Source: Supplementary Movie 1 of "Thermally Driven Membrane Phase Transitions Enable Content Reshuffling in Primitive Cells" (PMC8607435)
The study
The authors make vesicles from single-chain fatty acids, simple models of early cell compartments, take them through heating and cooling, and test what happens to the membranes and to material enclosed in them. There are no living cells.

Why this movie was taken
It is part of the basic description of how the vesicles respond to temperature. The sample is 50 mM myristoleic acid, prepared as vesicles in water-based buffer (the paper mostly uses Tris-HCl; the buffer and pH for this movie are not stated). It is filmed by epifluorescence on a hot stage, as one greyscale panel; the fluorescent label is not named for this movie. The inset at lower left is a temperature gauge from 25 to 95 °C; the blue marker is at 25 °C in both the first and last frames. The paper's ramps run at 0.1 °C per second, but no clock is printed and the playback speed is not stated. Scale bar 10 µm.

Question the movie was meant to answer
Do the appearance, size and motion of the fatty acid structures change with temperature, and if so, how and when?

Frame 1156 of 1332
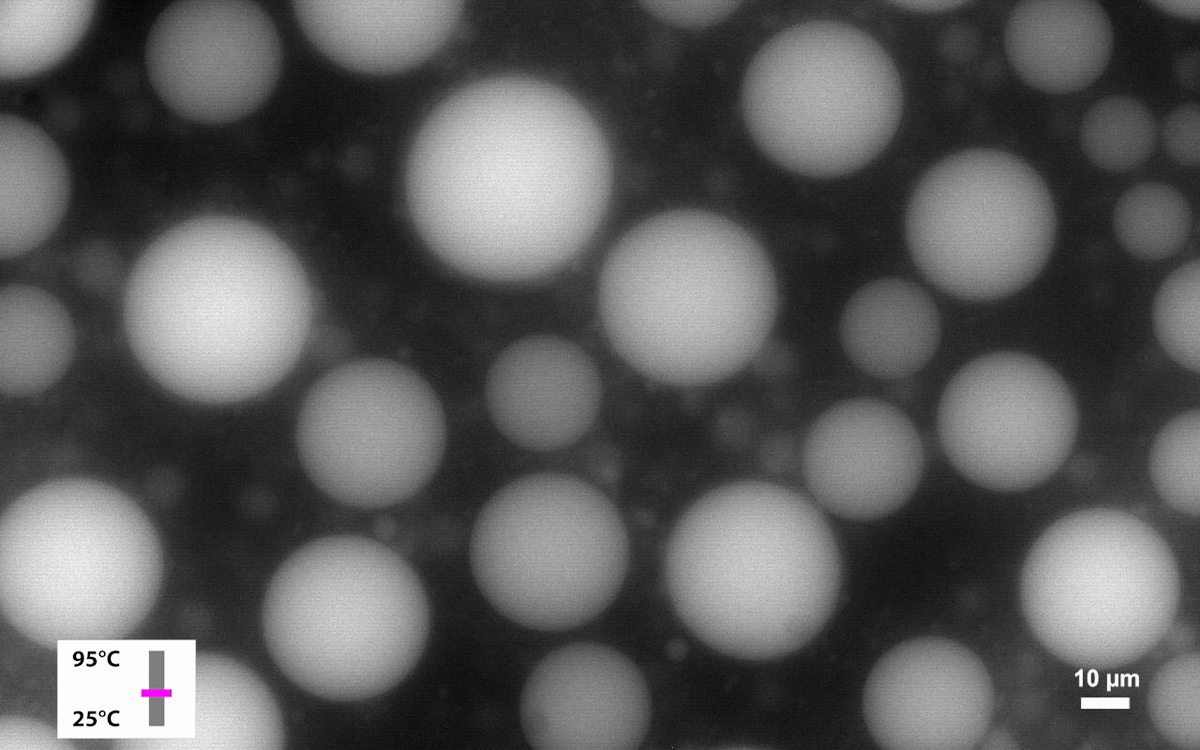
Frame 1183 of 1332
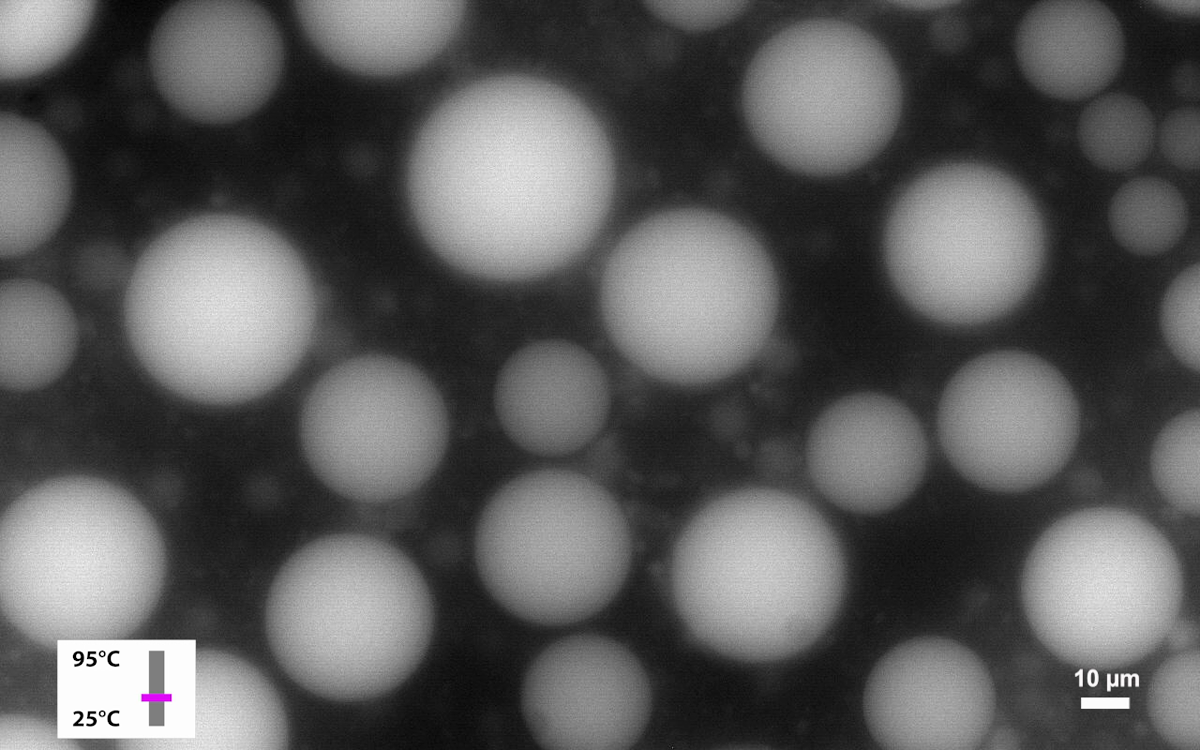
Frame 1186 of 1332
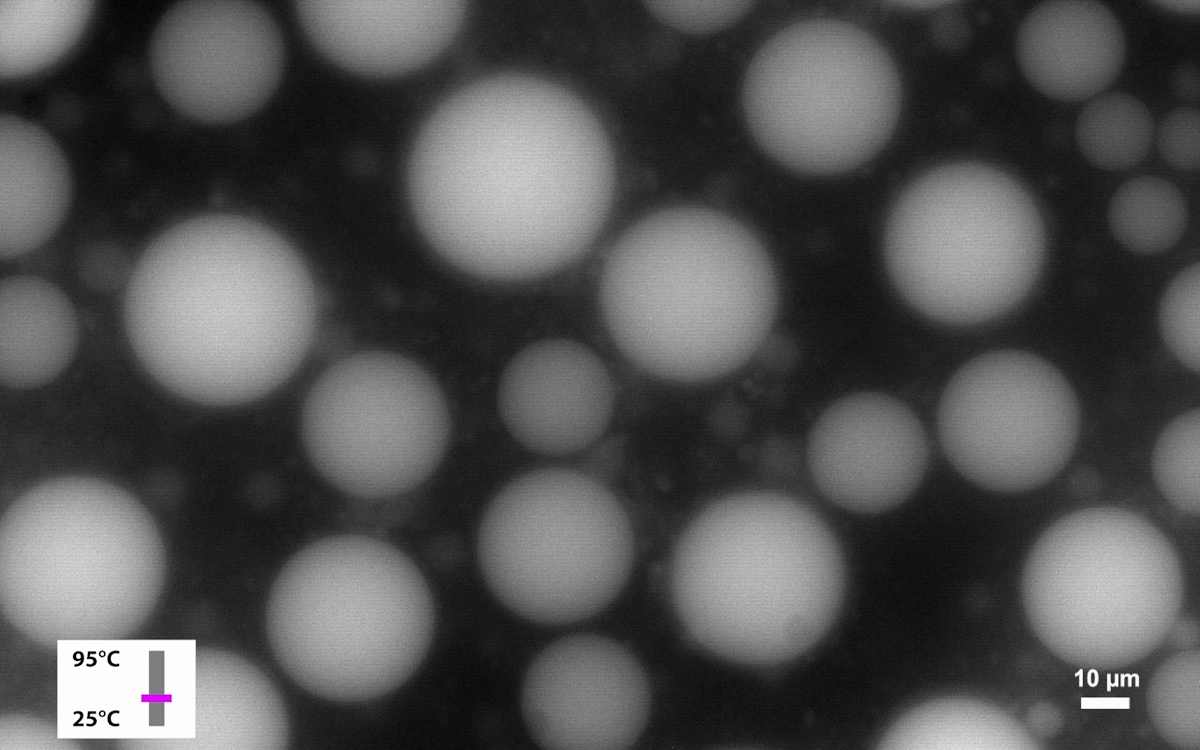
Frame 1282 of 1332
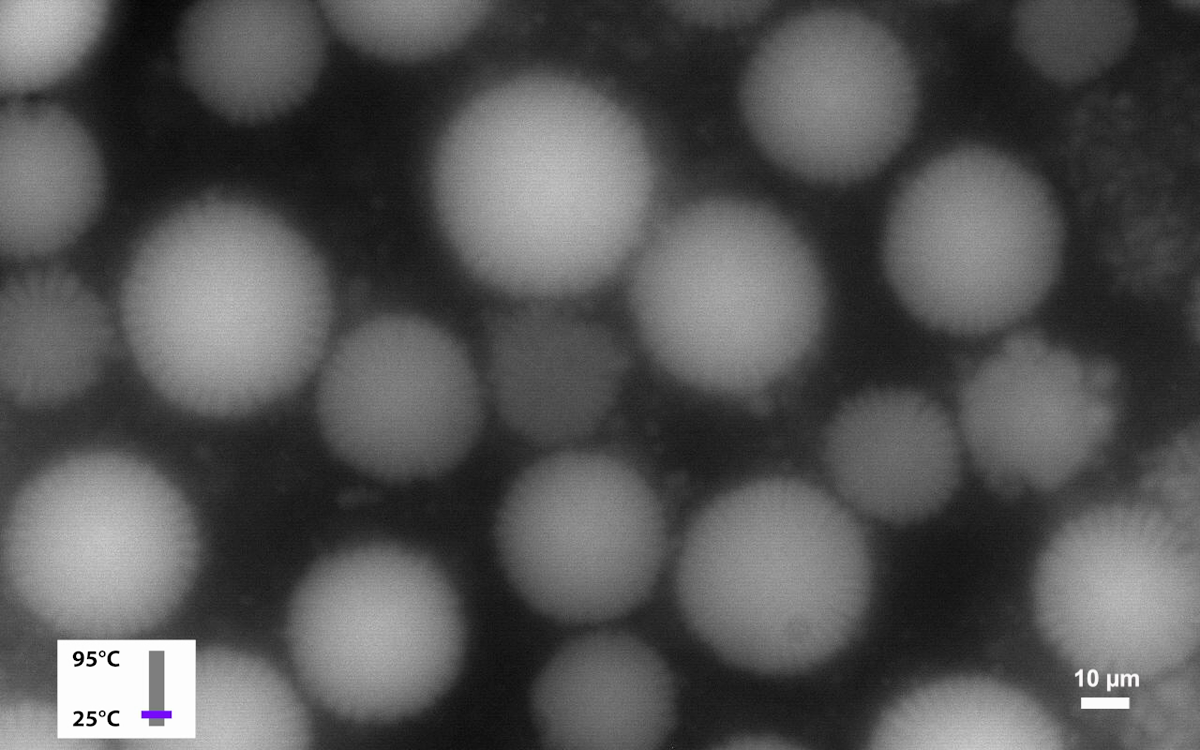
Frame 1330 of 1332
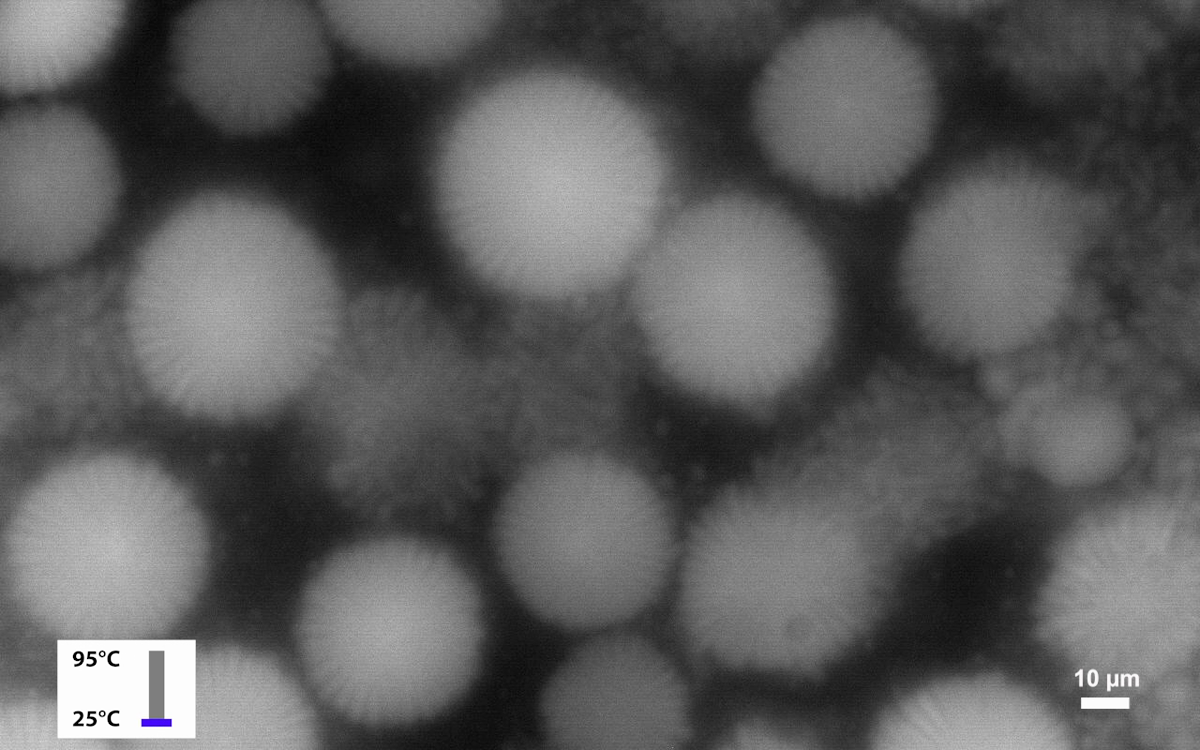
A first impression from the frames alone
Regularly spaced radial ridges grow on rehydrating oil droplets. Seen: smooth rims acquire fine radial striations that deepen on cooling and are strikingly even around a droplet, spaced roughly 2–3 µm by eye in the close-ups, while the interior stays bright and compact. Established: amphiphiles contacting water can grow myelin figures, and swelling skins can buckle with a selected wavelength. Inference: the regularity may reflect packed lamellar tubes or an instability of a hydrated shell. Each predicts a different relation of spacing to droplet size and time. The optics do not resolve layers.

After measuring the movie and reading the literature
Cooling fatty-acid droplets grow radial ridges of similar spacing
In one movie, as hot fatty-acid droplets cooled below about 42 °C their smooth rims broke into radial ridges with a dominant spacing of about 3 to 4 µm in 11 of 13 droplets that could be measured, while the droplets widened; what causes the ridges was not tested.

What counts against the claim comes first. The pattern is from one movie. A dominant spacing is found in 11 of 13 droplets that could be assessed. The second movie, with smaller droplets at lower concentration, shows it in 0 of 6, although a ripple of that spacing added to its rims was recovered. The cause is untested: neither movie can show membrane layers, volume or pH.

What is seen is clear. Droplet outlines stay smooth on cooling to about 44 °C. Between 42 and 38 °C all nine droplets I tracked develop radial stripes at the rim. The stripes run in all directions and are distinct from a fine camera pattern present throughout. Their spacing averages 3.5 µm in those nine droplets, larger than the 2-3 µm guessed by eye, and has no trend with radius between 16 and 24 µm. Two droplets added later gave 3.0 µm. Randomly placed spots do not reproduce the peak in 6 of 7 droplets tested. Single intervals vary widely, so the ridges are quasi-regular and not strikingly even. Once formed they keep their positions, and they become visible deeper inside the rim.

Outlines also widen, by 9-14% in eight droplets and 18% in one that was shedding material, starting within about two degrees of the ridges in 8 of 9. Neither reliably comes first. I first read the widening as water uptake, but profiles became flatter in all nine droplets, as spreading on the glass or a changed outer layer would also give. Swelling is therefore possible and not shown.

The favoured explanation is a hydrated lamellar layer that forms as the buffer becomes more alkaline and breaks into radial columns or corrugations. It fits the later release of worm-like and vesicular material and the multilamellar products in the paper. A buckling skin is a serious rival and may be the same process earlier on. The authors' folding and budding is not excluded.

The paper already shows the ridges in Figures 1c and S4 and calls them undulating folds. I found no spacing or size dependence there. Myelin growth by bilayer buckling from surfactant droplets is known. What is left as new is a measurement: a dominant spacing in one movie.

A decisive test would image droplets over a wider size range by confocal and polarised light, at several cooling rates and at both concentrations.

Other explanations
1. Buckling or creasing of a continuous skin (about 25%). For: preferred spacing early, pinned ridges. Against: mixed order of widening and ridging; no clear coarsening, though the test is weak. It may be an early stage of the favoured explanation, since bilayer buckling is a reported origin of myelins.
2. Authors' reading, curvature-driven folds leading to membrane budding (about 15%). For: material is shed later. Against: most large droplets ridge without visible shedding by the end. It predicts no spacing, so the data do not exclude it.
3. Droplet flattening or wetting of the wall that fingers at the contact line (about 5%). For: flatter profiles in 9 of 9. Against: some ridged droplets keep a nearly round profile (E_low, 0.65) while strongly ridged.
4. Adhering vesicles or debris (about 3%). Against: ridges run inside the rim and the spectrum differs from random spots.
5. Camera, compression or focus (under 2%). Against: all directions, temperature-limited onset, separate frequency.

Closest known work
Nearest: PMC8607435 (the source, opened) shows and names the same folds; left as new are the dominant spacing in 11 of 13 droplets, its lack of trend with size in nine, pinning and concurrent widening.
PMC7511956 (opened, passages): myelin filaments from C12E4 droplets by bilayer buckling on a blebbed surface; differs in amphiphile, long outward filaments and Marangoni pulling. It cites older work on lamellar interface instabilities that I did not open and that may report spacings.
PMC11638963 (opened, passages): oil-to-vesicle return and budding in fuelled fatty-acid-type vesicles; no radial ridges in the passages read.
PMC6381169 (opened, passages): lamellar vesicles to sponge droplets on heating, the opposite direction.
PMC11579963: abstract only, surfactant droplets growing myelin filaments.

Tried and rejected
- First spectrum: search window began at the peak, so repeated with a wider one (replaced by 11).
- Peak-to-peak CV against random placement: inconclusive; a spectral null was used instead.
- Fixed-ratio depth of 7-9 µm: partly rising contrast; half-maximum gives 2-5.5 µm.
- Texture spectrum of collapsed droplets: failed or dominated by large structure.
- Further droplets averaged without tracking: blurred by drift, repeated with tracking.
- My earlier reading that centre dimming shows water uptake: dropped, because flattening predicts the same and profiles became flatter.
- Movie 2 as a weak negative: an injected ripple was recovered, so it is counted as a real absence.

